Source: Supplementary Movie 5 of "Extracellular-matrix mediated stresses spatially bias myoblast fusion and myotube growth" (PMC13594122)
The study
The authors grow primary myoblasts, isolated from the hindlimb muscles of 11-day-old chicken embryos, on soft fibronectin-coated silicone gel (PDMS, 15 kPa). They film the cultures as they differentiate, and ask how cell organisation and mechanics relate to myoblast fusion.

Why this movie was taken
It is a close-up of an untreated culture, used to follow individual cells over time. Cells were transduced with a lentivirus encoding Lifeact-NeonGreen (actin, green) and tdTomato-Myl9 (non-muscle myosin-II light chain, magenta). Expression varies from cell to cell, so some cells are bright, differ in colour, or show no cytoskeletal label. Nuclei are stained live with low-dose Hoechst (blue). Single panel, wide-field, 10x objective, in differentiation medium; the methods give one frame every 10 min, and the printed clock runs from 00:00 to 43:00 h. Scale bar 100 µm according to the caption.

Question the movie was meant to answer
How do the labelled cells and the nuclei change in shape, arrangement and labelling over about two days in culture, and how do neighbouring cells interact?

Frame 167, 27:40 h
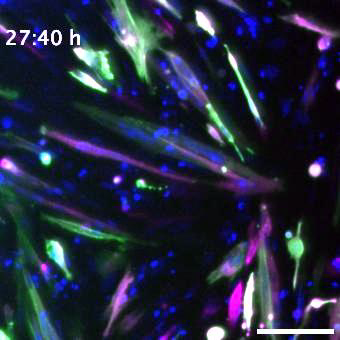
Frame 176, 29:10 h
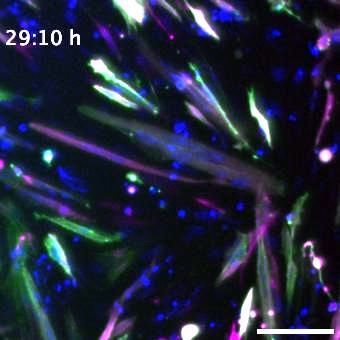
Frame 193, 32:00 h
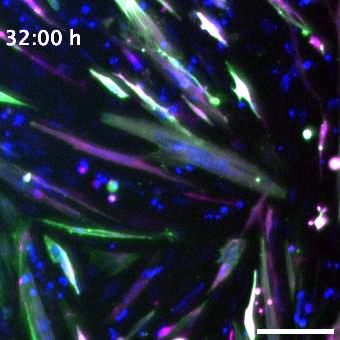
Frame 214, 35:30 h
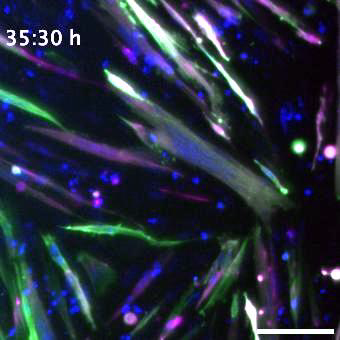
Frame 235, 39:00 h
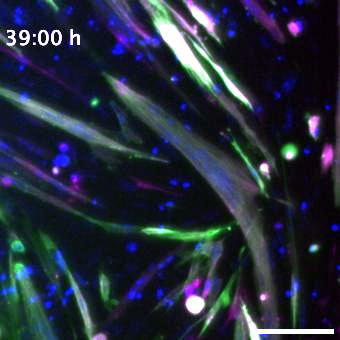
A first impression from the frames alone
Lifeact appears to spread into the band before Myl9 does. Seen: after 31:50 the cell loses most of its Lifeact while the band's Lifeact rises, including at the rear end the cell did not cover. At 33:10 the remnant is still visibly Myl9-tinged and enters the band as an arm that evens out later. Established: Lifeact binds actin weakly and exchanges fast, whereas Myl9 is built into myosin-II, often in filaments. Inference: the donor's contractile cortex may survive as a local Myl9-rich domain after the cytoplasm connects, and could help pull the donor in. An underlying Myl9-labelled cell could look the same.

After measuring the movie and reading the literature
Fused cell keeps myosin after sharing actin probe
In two of three filmed cell fusions scored, both into the same growing muscle fibre, a patch rich in labelled myosin remained where the newcomer had been after its actin label had largely drained away, although where it could be timed both labels began entering the fibre together.

Two limits come first. The cause of the effect cannot be tested in these files, and the count is small: a myosin-rich remnant in 2 of 3 scored fusions, both into the same myotube.

At about 32 h a very bright myoblast fuses with a dim myotube. Its Lifeact falls from 240 to 74 grey levels in four frames while Lifeact jumps along the myotube, including a rear prong the cell never covered (72 to 140). The paper scores fusions by exactly this mixing.

The first reader's title is not supported. In the rear and front of the myotube both labels begin to rise in the same 10-min frame and follow the same course (rear at frame 194: 95% of the Lifeact rise, 87% of the Myl9 rise). This is one fusion, and bleed-through may supply part of the small Myl9 rise.

What differs is what stays. By frame 196 the donor's arm has the Lifeact level of the mid-myotube, yet its brightest Myl9 ridge is 2.2 times higher, and still 1.5-1.7 times higher 2-3 h later. A fixed-axis average is less generous: the absolute excess is gone in about an hour, although the red/green ratio stays raised longer. A hidden second cell is unlikely, since the arm's Lifeact settles at the myotube's level, but clipping prevents excluding it.

Movie 6 enlarges the same region. A second saturated donor loses most of its Lifeact within one 10-min step and leaves a thin red rim for at least 110 min. A third fusion, between a dim green and a dim magenta cell, leaves no such patch: half-rise is 33 min for Lifeact and 39 for Myl9. Retention was thus seen only in saturated donors, and overexpression may matter.

My reading is two Myl9 pools, one mobile and one in filaments or cortex (about 60%, inferred). Myosin in muscle filaments exchanges in such a biphasic way (PMC8972040), and titin spreads over hours after fusion (PMC11651650). Two observations weaken it: the second donor's patch intensifies before fading (1.45, 1.94, 1.46 times the median), and the myotube's own retracting prong turns Myl9-rich without an evident fusion. Recruitment or concentration in a shrinking tail is therefore the main rival.

Supplementary Fig. 3a shows the second rim without comment; main Fig. 2b could not be displayed. Whether the retained myosin pulls is untested. Photoactivated Myl9, a cytosolic colour, and more fusions from separate cultures would decide.

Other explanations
1. Local concentration or new recruitment of Myl9 in a retracting tail, not survival of the donor's own pool (about 18%). FOR: the band's retracting rear prong turns Myl9-rich without an evident fusion (f207-224); the second donor's patch intensifies before fading (1.45 to 1.94 to 1.46). AGAINST: the remnant is present in the first frames after Lifeact leaves, in the donor's footprint. Needs photoactivated Myl9; cannot be run.

2. Size-dependent diffusion alone, no bound pool (about 12%). FOR: the tail keeps Myl9 longest; Myl9 is about 5 min slower than Lifeact in both directions in the dim pair, below one frame. AGAINST: Myl9 reaches the distant rear and front with Lifeact's timing (n = 1, bleed-through not excluded); the rim shape. Pore-limited exchange could hide a mobility difference in the pair.

3. A separate Myl9-rich cell under the clipped donor (about 6%). FOR: clipping hides anything beneath; a separate Myl9 arm before contact therefore cannot be ruled out in pixels. AGAINST: the arm's Lifeact drops to the band's level and stays there; similar rim at the second donor.

4. Clipping, bleed-through or video chroma blur (about 4% for retention). The post-f196 arm is unclipped and red is high where green is low, so green bleed cannot make it. Bleed-through is a serious alternative for part of the small red rise in the band.

In all of these, aggregation of overexpressed tdTomato-Myl9 is possible: retention was seen only in the two saturated donors.

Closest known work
Nearest opened: PMC11651650 (eLife 2024, passages): mCherry- and eGFP-titin muscle cells filmed during fusion; titin spreads gradually through the syncytium in culture, faster in immature cells, and stays near donor nuclei in vivo. Same: a donor's cytoskeletal protein is redistributed over hours. Differs: titin, no actin probe alongside.

PMC8972040 (FEBS Open Bio 2022, passages): myosin heavy chain in thick filaments exchanges about 20% in 10 min, half in about 3 h. Same: fast and slow myosin pools. Differs: sarcomeric Myh3, no fusion.

Not opened, search result only: PMC4256407 (Drosophila live F-actin in myoblast fusion) and PMC7717565 (Lifeact-F-actin structure).

What is left as new: a non-muscle myosin light chain remaining locally after the actin probe has left, in 2 fusions into one myotube. Seven searches found no such comparison, within titles and abstracts of open papers.

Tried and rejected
Pixel scan for 'green lost, red kept' in the main movie: four hits, three (f191-193) being this event and one (f84) a white cell apparently joining an already magenta cell, so uninformative. The reverse scan gave more hits (10); not each inspected. The same scan in Movie 4 gave 56 against 176 merged hits, i.e. the opposite direction was commoner; I did not use it because the criterion mostly catches moving cells in coarse frames, but it gives no support for a general rule. Template matching did not find the close-up in Movie 4 (scores below 0.3). Mass balance abandoned because of clipping. Mirror test for selection bias in Movie 6: the greenest pixels are 1.25-1.42x in green and 1.13-1.58x in red, the reddest 1.43-1.94x in red and 1.01-1.19x in green; a green-rich tip is nonetheless visible at the band's rear (a check images). The mid-band Myl9 plateau is too small to normalise.

